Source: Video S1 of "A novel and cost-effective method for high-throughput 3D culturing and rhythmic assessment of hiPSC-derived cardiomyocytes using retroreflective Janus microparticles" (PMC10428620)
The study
The authors grow cardiomyocytes derived from human induced pluripotent stem cells as small spheroids on PAMCELL R100 plates, which carry 100 µm adhesive pads of RGD-coated silica beads, and test ways of following their rhythm, mainly reflective particles attached to the cell surface.

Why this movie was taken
It is the calcium-dye recording made before the particle-based measurements. One spheroid on a PAMCELL plate was loaded with the calcium dye Fura-2/AM for 30 min and filmed on a confocal microscope with a 20x objective; no drug or pacing is mentioned for this movie. Green is taken to be the dye signal, analysed in the paper as fluorescence change over baseline. The excitation wavelength is not given, so whether brighter means more calcium is not certain. Single panel, 26 frames. The methods give 24 frames per second for acquisition, but no clock is printed and the real interval in this file is not confirmed. Scale bar 10 µm.

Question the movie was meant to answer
Does the calcium-dye signal in the spheroid change over time, and if so, where and with what timing across it?

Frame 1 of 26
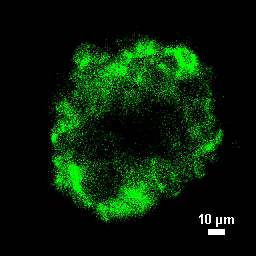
The spheroid is a ball of cardiomyocytes derived from human iPSCs, about 100 by 120 µm in this optical section and so a little wider than the RGD-coated pad that its lowest cells probably grip through integrins. In such cells, a spontaneous action potential opens L-type calcium channels, and the entering calcium releases more from the sarcoplasmic reticulum through ryanodine receptors. The rise drives contraction, then SERCA and the sodium-calcium exchanger clear it. Gap junctions normally carry the depolarisation between cells within milliseconds, so a well-coupled spheroid should flash almost as one, while poorly coupled cells would fire out of step. The recording probes this with Fura-2, whose brightness may rise or fall with calcium depending on excitation.

At this moment the outer cells hold most of the detectable dye, with several bright cells or clusters around the rim and a nearly dark core. That pattern probably reflects shallow dye penetration in a 30 min loading and light lost in deep tissue; a core of dead or poorly loaded cells is also possible. The bright patches may hold more dye or differ in calcium. One frame cannot separate these, nor tell whether the spheroid is resting or mid-transient, so only change over time will show its activity.

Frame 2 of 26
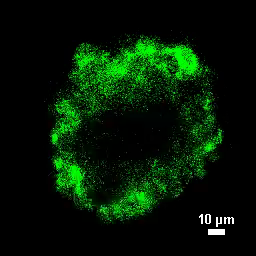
The cells on one side of the spheroid enter a drop in dye signal that has not reached the other side. On the side holding the long bright streak and the broad rim cluster beside it, the signal falls by about 30% in the broad cluster and more in the fainter tissue inside it. Cells along the opposite rim hold or brighten slightly, and the brightest cluster there fills in. The border between the two states runs almost straight across the spheroid, ignoring cell outlines. That suits a confocal scan that reads one side first and catches a single shared change partway better than two groups of cells firing independently, so gap-junction coupling need not be poor.

If Fura-2 brightness here rises with calcium, the dimming cells may be clearing it through SERCA and the sodium-calcium exchanger; with the other excitation, ryanodine receptors are releasing it. The broad cluster's bright centre slides almost 2 µm along the rim and the streak about 1 µm, so the dimming side may already be contracting, and some of its loss could be movement or focus. One step cannot yet establish a beat.

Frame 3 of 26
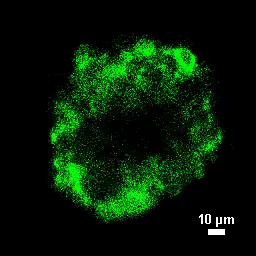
The cells that dimmed in the last step now recover, while the opposite rim takes its turn to dim. The broad rim cluster, reduced to a small spot, spreads again into a bright patch, and the nearby streak widens. Meanwhile the brightest cluster on the opposite rim loses signal at its centre, leaving a ring that could outline a nucleus or a less loaded cell. This is the order expected if one shared dip began partway through the last scan and was ending during this one. Truly out-of-phase cells would look similar. The reversal favours calcium cycling over bleaching or dye leak, though one reversal is not yet a rhythm.

At 24 frames per second, a two-frame cycle would be 12 Hz, far above the roughly 1 Hz typical of these cells, so a real beat here would require slower sampling. The broad cluster slides back by almost 2 µm and the streak by about 1 µm, while the lobe protruding from the opposite rim shifts about 1 µm the other way from its last position. Movement therefore accompanies the dip on each side in turn, probably as contraction, and may contribute to the signal change.

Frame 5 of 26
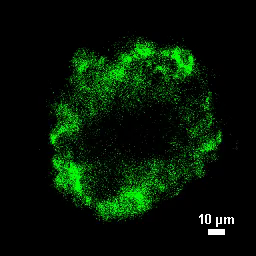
The cells now change in the same direction around the whole rim: the dye signal rises, then falls, most strongly on the side holding the brightest cluster. That cluster first thickens, then breaks into a thin, gapped ring around a dark centre, while the broad rim cluster fades only modestly. This shared fall weakens the idea of out-of-phase cells and suits a coupled transient, with the later-read side perhaps already recovering when the scan reached it.

As the signal falls, the brighter side shifts inward and along the rim, by about 2 µm at the protruding lobe and about 1 µm at the brightest cluster, while the opposite side hardly moves. This is probably contraction. Force normally lags calcium, so the cells could be shortening as SERCA clears calcium; alternatively, Fura-2 may dim as calcium rises. Movement out of focus could add to the dimming.

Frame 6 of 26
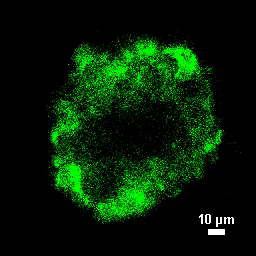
The spheroid now reverses the last step: the dye signal rises around much of the rim as the displaced edge moves back outward, so the cells are probably relaxing after a contraction. The brightest cluster fills in most strongly and returns by a little over 1 µm and the protruding lobe by about 2.5 µm, while the streak on the opposite side brightens with almost no movement. The gap within the cluster's outer part closes, so it was not a fixed unstained structure, but the pocket on its inner side stays dark and could still be a nucleus or poorly loaded cell.

Dim signal has now coincided with the inward position and bright signal with the outward one. This fits Fura-2 excited where calcium lowers its brightness, with SERCA clearing calcium as cells relax. If brightness instead rises with calcium, a new transient may be starting before force develops. Tissue moving back into focus could produce part of the gain, though the brightening where movement is small argues against motion alone.

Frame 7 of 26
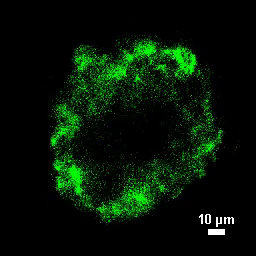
The dye signal falls again around the whole spheroid, most clearly in the fainter cells between rim and core, which lose nearly half, while rim clusters lose about a fifth to a third. The streak narrows, the broad rim cluster thins, and even the faint rim between that cluster and the brightest one dims. The fall is therefore shared, as expected of cells coupled through gap junctions.

Movement is less even. The brightest cluster is dim yet has moved by less than 0.5 µm, whereas the rim near the streak slides almost 2 µm along the edge towards the streak, and the streak and broad cluster shift by about 1 µm. If the scan reads the brightest cluster's side first, as the earlier one-sided dip suggested, those cells were caught dimming before they moved and the others slightly later, once they were moving. That order suits a calcium rise that dims Fura-2 and precedes force. It fits less well with contraction or loss of focus causing all the dimming, although a change in depth without sideways movement would be missed.

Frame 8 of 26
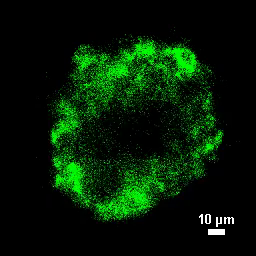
The dye signal now recovers in cells all around the spheroid, most clearly in the fainter cells between rim and core that had just dimmed. The broad rim cluster widens, the streak thickens, and the brightest cluster fills in. Even the nearly dark core regains a trace of signal, which may be light from neighbouring cells. Because widely separated regions brighten together, this suits a shared, gap-junction-coupled calcium change better than independent firing, although a small shift in depth could also lift the whole section.

The rim near the streak slides almost 2 µm back along the edge, away from the broad cluster, and the streak and broad cluster also return, while the brightest cluster, which had hardly moved, stays put. The moved tissue is therefore probably relaxing. If calcium dims Fura-2 here, SERCA and the exchanger are clearing it; if calcium brightens the dye, ryanodine receptors may be releasing it before force builds.

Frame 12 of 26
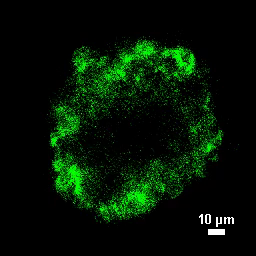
The cells go through two more falls in dye signal with a recovery between. At frame 9 most of the spheroid brightens further, but the outer part of the broad rim cluster has already begun to dim. At frame 10 the rim holding the brightest cluster is low while the broad cluster is nearly level, frame 11 is bright everywhere, and frame 12 is dim on all sides. A scan that reaches the broad cluster last would catch the start of a shared dip there first, and its continuation on the early-read side one frame later, so this still suits one gap-junction-coupled calcium rhythm. The full recovery rules out bleaching as the main cause.

The lobe moves by about 2 µm and the brightest cluster by about 1 µm in both dim frames, while the rim near the streak, the streak and the broad cluster move by 1-2 µm only in the second. Contraction therefore accompanies each dip, fitting Fura-2 excited where calcium lowers its brightness, though tissue leaving focus remains possible. The swings last only one or two frames, so a single frame pair cannot give a beat rate or a direction of spread.

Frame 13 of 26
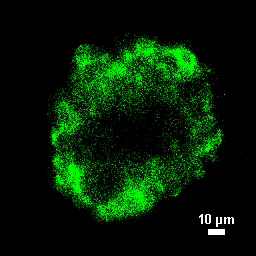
The cells recover from the deep shared dip in one frame, and the dye signal rises on every side of the rim and in the fainter tissue inside it. They are probably relaxing, because the protruding lobe moves back by about 2 µm and the brightest cluster, which fills in, by less than 1 µm. The rim near the streak slides almost 2 µm away from the broad rim cluster, as it did during the earlier recovery at frame 8.

That repeated pairing of brightening with the same tissue movement makes fluctuating illumination alone less likely. It does not rule out focus change, although a small inner spot brightens while barely moving. If calcium dims Fura-2 here, SERCA and the sodium-calcium exchanger are lowering calcium as the myofilaments relax; if calcium brightens it, a new release may be starting. The rise shows no wave across the spheroid, which fits gap-junction coupling or sampling too coarse to resolve one.

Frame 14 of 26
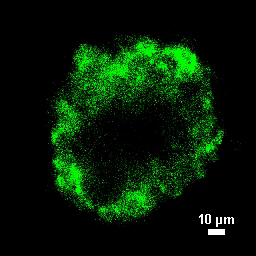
The dye signal falls on one side of the spheroid only, as it did at frame 2. The broad rim cluster thins and loses about a quarter of its signal, the streak narrows, and the faint tissue between them and the core dims by over a third. The opposite rim holds its signal, and the brightest cluster there fills in further over its dark pocket, so that pocket varies with signal or focus rather than marking a fixed nucleus.

The border between bright and dim tissue again runs almost straight across, whatever cells lie on it. That favours a scan that reads the bright side first, catching a shared change partway through the frame. Gap-junction conduction is normally much faster than a frame, so a cell-to-cell delay is a weaker explanation, although a slow wave along the same axis would look alike.

The broad cluster slides by about 1.5 µm, the streak by only about 0.5 µm, and the far rim stays outward. The dimming therefore extends well beyond the tissue that has clearly moved, which suits ryanodine receptors releasing calcium that dims Fura-2 shortly before force spreads. If calcium brightens the dye, SERCA would be clearing it instead. A slight focal tilt could also dim one side.

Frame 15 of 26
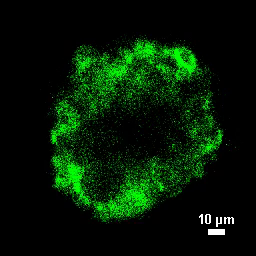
The two sides of the spheroid now trade states, repeating the sequence of frames 1 to 3. The streak and broad rim cluster regain dense signal, as does the faint tissue inside them, while the opposite rim dims and the brightest cluster reopens its dark pocket.

If the scan reads the brightest cluster's side first, a single shared dip could begin partway through frame 14 and be ending in this one, hitting first the late-read side, then the early-read side. That makes scan timing more likely than poor gap-junction coupling, though truly out-of-phase cells or a rocking spheroid would look similar.

The lobe on the dimming rim shifts about 1 µm inward and the brightest cluster about 0.5 µm, while the broad cluster slides back by about 1.5 µm, so contraction probably accompanies the dip. If calcium dims Fura-2 here, the dip is a brief calcium rise followed by SERCA and exchanger clearance; if it brightens the dye, it is the trough between releases. Focus change could still contribute.

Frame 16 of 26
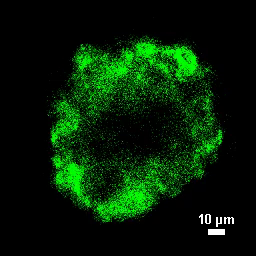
The spheroid now reaches a shared bright state, which is what a single dip split by the scan predicts. The cells that dimmed last regain signal: the brightest cluster fills in around its dark pocket, and its neighbours along that rim and the faint tissue inside them brighten. The streak and broad rim cluster, already recovered, brighten a little more instead of dimming in exchange. That weakens a simple alternation between out-of-phase sides or a steadily rocking spheroid, although a slow wave starting near the broad cluster would give the same order.

The lobe on the recovering rim moves back by about 1 µm, so its cells are probably relaxing after a small contraction, while the opposite side hardly shifts. If calcium dims Fura-2 here, SERCA and the sodium-calcium exchanger have brought calcium back towards rest; if it brightens the dye, a release is under way before force builds. Even the nearly dark core has its faint signal back near its highest level, but light spilling from brighter cells could produce that.

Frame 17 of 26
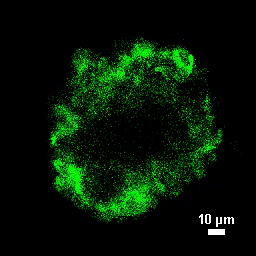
The spheroid leaves its shared bright state and probably contracts again, much as it did at frame 5. The dye signal falls most along the rim holding the brightest cluster and in the faint tissue inside it. The broad rim cluster thins only modestly and the streak stays bright.

The lobe moves by almost 3 µm, the brightest cluster by about 1.5 µm and the rim above the streak by about 1 µm, all in the same rotational sense, while the faint rim between the brightest and broad clusters stays still. The section therefore swivels slightly about that quiet rim rather than closing in on its centre, which contraction of unevenly arranged or unevenly attached cells could produce. The cluster's dark pocket reopens, and a small inner spot stays bright as its surroundings dim, so local shape or focus also changes.

Low signal again accompanies movement, as expected if calcium dims Fura-2 here. If calcium brightens it, force is outlasting a transient that SERCA is already clearing. The uneven drop could be a brief dip caught mainly by the early-read side, but tissue leaving focus there would look similar.

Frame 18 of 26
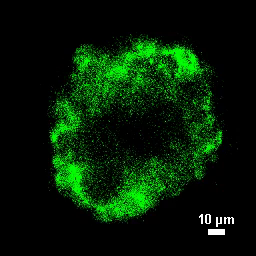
The spheroid probably relaxes from the contraction seen at frame 17, in a single frame as after frames 5 and 12. The brightest cluster moves back by about 1.5 µm, the protruding lobe by about 2.5 µm and the rim near the streak by about 1 µm, undoing the swivel, while the broad rim cluster and the faint rim next to it hardly shift.

The dye signal rises with this movement, most strongly in the brightest cluster, whose dark pocket shrinks, and in the faint tissue inside that rim. If calcium dims Fura-2 here, SERCA and the exchanger have lowered calcium and the myofilaments are letting go; if it brightens the dye, a new release may precede force.

The small inner spot instead loses its sharp, bright form as its surroundings brighten. A uniform change in illumination would not do that, so tissue probably also moves through the focal plane, and brightness here is not a pure calcium readout.

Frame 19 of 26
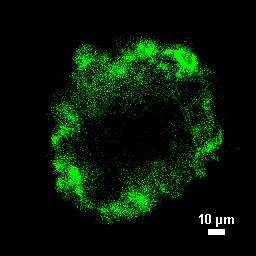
The spheroid is caught at the start of another dip. The outermost cells beside the brightest cluster and the lobe have lost only about a tenth to a sixth of their signal, whereas the faint tissue between rim and core has lost almost half and the broad rim cluster nearly a third. Because the brightest cluster's side is probably read first, its cells were recorded just as the fall began and the others a fraction of a frame later.

The movement follows the same order. The brightest cluster and lobe stay within about 0.5 µm of their relaxed positions, while the rim near the streak, the streak and the broad cluster have each already slid by about 1.5 µm. As at frame 7, the earliest-read cells are dimming before they move.

A signal change that leads movement is what excitation-contraction coupling predicts: in other iPSC-derived cardiomyocytes, contraction starts only after the calcium transient has begun (PMC5754453). The dimming is therefore more likely to be ryanodine receptors releasing calcium, with Fura-2 excited where calcium lowers its brightness, than SERCA clearing it. A change in depth without sideways movement could still contribute.

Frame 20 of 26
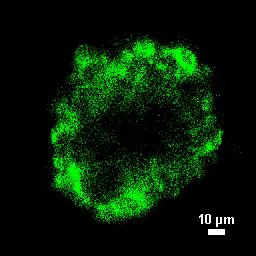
The dye signal recovers over the whole spheroid, most strongly where it had fallen most, so SERCA and the exchanger are probably clearing calcium if it dims Fura-2 here, as the order at frame 19 suggested. The broad rim cluster broadens, the streak regains its tail, and faint tissue brightens far in from both sides.

The broad cluster slides back by almost 2 µm and the rim near the streak by over 1 µm, so that side is relaxing. The lobe and brightest cluster are still displaced by about 0.5 µm, having presumably contracted and nearly relaxed between their two readings.

The spheroid closely resembles frame 8, just as frames 14, 15 and 17-19 resembled 2, 3 and 5-7. The matching frames are not copies: their fine noise differs, and the outer rim that was already dim at frame 7 was only starting to dim at frame 19. The 12-frame repeat is therefore best explained by a steady beat sampled about every two and a half frames, with successive beats caught at slightly different phases.

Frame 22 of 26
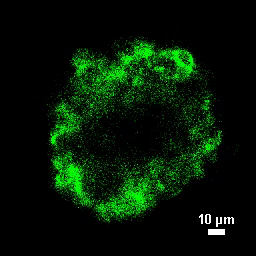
The spheroid's cells relax fully and then contract again. At frame 21 the dye signal is high everywhere and all parts of the rim are back in place. One frame later it falls, by about a third in the brightest cluster and the faint tissue near it and by a fifth to a quarter in the broad rim cluster, while the lobe moves almost 3 µm and the brightest cluster about 1.5 µm inward and along the rim. The rim near the streak moves less than 1 µm, and the broad cluster hardly at all. The early-read side is thus caught mid-contraction, and the late-read side probably when it is almost relaxed again.

If calcium dims Fura-2 here, as seems likely, ryanodine receptors have released it and the myofilaments are pulling. A small inner spot becomes compact and distinct as its surroundings dim, as in the contracted state at frame 17, so contraction probably also carries different tissue into the focal plane.

This rise and fall matches frames 9-10 and extends the 12-frame repeat expected of a steady beat.

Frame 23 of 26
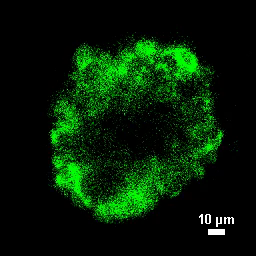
The spheroid probably relaxes from the contraction seen at frame 22, again within one frame. The protruding lobe moves back by almost 3 µm and the brightest cluster by about 1.5 µm, while the broad rim cluster, already in place, hardly shifts. The dye signal rises in the same step all around the rim and in the faint tissue inside it; the broad cluster widens and the brightest cluster's dark pocket shrinks to a small remnant.

If calcium dims Fura-2 here, SERCA and the exchanger have lowered calcium and the myofilaments are letting go; if it brightens the dye, a new release may precede force. The small inner spot blurs as its surroundings brighten, so a focus change still contributes.

At 24 frames per second this relaxation would take about 40 ms, whereas iPSC-derived cardiomyocytes usually need a few hundred, so the real interval is probably longer. The step also matches the recovery just before frame 12, at the same point in the repeating beat.

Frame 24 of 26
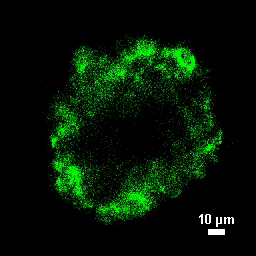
The spheroid's cells probably contract again, with the dye signal falling all around the rim and most completely in the faint tissue bordering the core. The lobe moves by about 2 µm and the rim above the streak slides almost 2 µm towards the streak, reversing its movement at frame 13. The streak and broad rim cluster follow by about 1 µm in the same rotational sense, and the brightest cluster by only about 0.5 µm as its dark pocket reopens. The faint rim between the brightest and broad clusters is the steadiest part.

Together with frames 17 and 22, this suggests that each contraction swivels the section slightly about that quiet rim, with little overall shrinkage. Uneven adhesion to the pad or uneven myofibril alignment could cause that.

If calcium dims Fura-2 here, ryanodine receptors have released it and the myofilaments are shortening; if it brightens the dye, SERCA is clearing it while force persists. Tissue leaving focus could deepen the fall. The state closely matches the deep dip at frame 12, as a steady beat caught at nearly the same phase would.

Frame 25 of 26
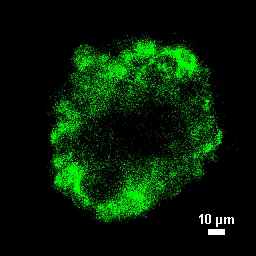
The spheroid's cells probably relax from the contraction seen at frame 24, again within one frame. The rim above the streak slides back by about 1.5 µm and the protruding lobe by about the same, the streak and broad rim cluster return by about 1 µm, and the brightest cluster, which had moved least, fills in over its dark pocket. The swivel of the section is thus undone.

The dye signal rises all around the rim, the streak regains its dense tail, and faint tissue brightens towards the still-dark core, whose trace of signal also returns. If calcium dims Fura-2 here, SERCA and the sodium-calcium exchanger have lowered calcium; if it brightens the dye, a new release may precede force. Tissue returning to focus could add to the gain.

The step repeats the recovery at frame 13, so a second 12-frame sequence is complete. The bright state is as bright as at the start, so neither bleaching nor dye loss has weakened the signal noticeably.

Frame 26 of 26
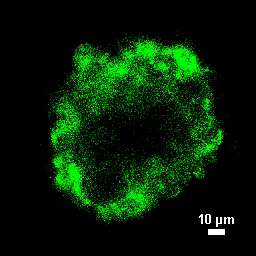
The broad rim cluster and the tissue inside it are probably starting the next calcium rise, while the rest of the spheroid is still at rest. The cluster's dense centre thins and the tissue behind it darkens; the brightest cluster fills in, the lobe stays outward, and the broad cluster has slid by only about 0.5 µm. Calcium release that dims Fura-2, caught by the scan just before force builds, fits this best; a slight focal tilt remains possible.

This resembles frames 2 and 14, but the straight border between bright and dim tissue lies nearer the broad cluster each time. A copied loop would keep it fixed, whereas a steady beat slightly longer than 2.4 frames would shift it this way.

Dips fall at about frames 2, 5, 7, 10, 12, 14, 17, 19, 22, 24 and 26. With scan order allowed for, they fold into one repeating shape about 2.4 frames long: the signal drops by roughly a third within about 0.4 frame and recovers over more than one. A fast fall and slow recovery is an upside-down calcium transient. At 24 frames per second the beat would be 10 Hz, implausibly fast; about 1 Hz would imply roughly 0.4 s per frame.

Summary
The spheroid's cardiomyocytes beat spontaneously and almost as one. In such cells, depolarisation admits calcium, ryanodine receptors amplify it, myofilaments shorten, and SERCA and the sodium-calcium exchanger restore rest. Gap junctions normally synchronise neighbours.

Fura-2 shows mostly in the outer cells, around a nearly dark core. Its signal dips at about frames 2, 5, 7, 10, 12, 14, 17, 19, 22, 24 and 26, once every 2.4 frames, and returns to the same bright level, so bleaching is negligible. Once scan order is allowed for, all dips fold into one shape: a drop of about a third within roughly 0.4 frame, then recovery over more than one frame.

Rim tissue moves by about 1-3 µm with each dip and returns, as in contraction and relaxation. The dip leads the movement by about 0.1-0.3 frame, clearest at frames 7 and 19, and outlasts it. In other iPSC-derived cardiomyocytes contraction likewise starts after the calcium rise and ends before its long tail (PMC5754453). The dips are therefore probably calcium transients seen with Fura-2 excited where calcium lowers its brightness. The near-match every 12 frames is a sampled beat and not looped footage, because the noise differs and the phase drifts.

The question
Yes, the dye signal changes with time, rhythmically, all around the rim and in the faint tissue inside it. The core's weak signal falls on the same beats, though light from neighbouring cells could explain that. How much of the dip is calcium remains uncertain, because movement and focus also alter brightness.

At frames 2, 14 and 26 the side with the streak and broad rim cluster dims before the opposite rim. The border is straight, ignores cell outlines, and shifts as expected for a steady beat, so line-by-line scanning is the likeliest cause. After allowing for it, regions differ by only about 0.05 frame. A slow wave along exactly the scan axis cannot be excluded, and the direction of any true spread is unresolved. The rate in beats per second cannot be read: 24 frames per second would give an implausible 10 Hz, while calcium transients lasting about 0.8 s, as reported for ventricular-like cells (PMC6078349), would suggest roughly 0.4-0.5 s per frame and about one beat per second.

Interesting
First, the fast fall and slow recovery, with movement following, look like an inverted calcium transient. I am fairly sure of the shape and order and moderately sure of the cause, since movement in depth could add to it. Ratiometric Fura-2 imaging at high speed, with and without blebbistatin, would separate calcium from movement.

Second, contraction shows in this plane as a swivel of about one degree, with almost no shrinkage; the faint rim between the brightest and broad clusters stays nearly still. Uneven adhesion to the RGD pad or uneven myofibril alignment could cause this. I am fairly sure of the movement but not of these causes. Volumetric tracking followed by sarcomere and integrin staining would test them.

Third, the core stays almost dark. Poor dye penetration or light loss seems likeliest, with dead or non-myocyte cells possible; my confidence in any one is low. A genetically encoded calcium indicator with two-photon imaging, then viability and troponin staining of sections, would distinguish these.

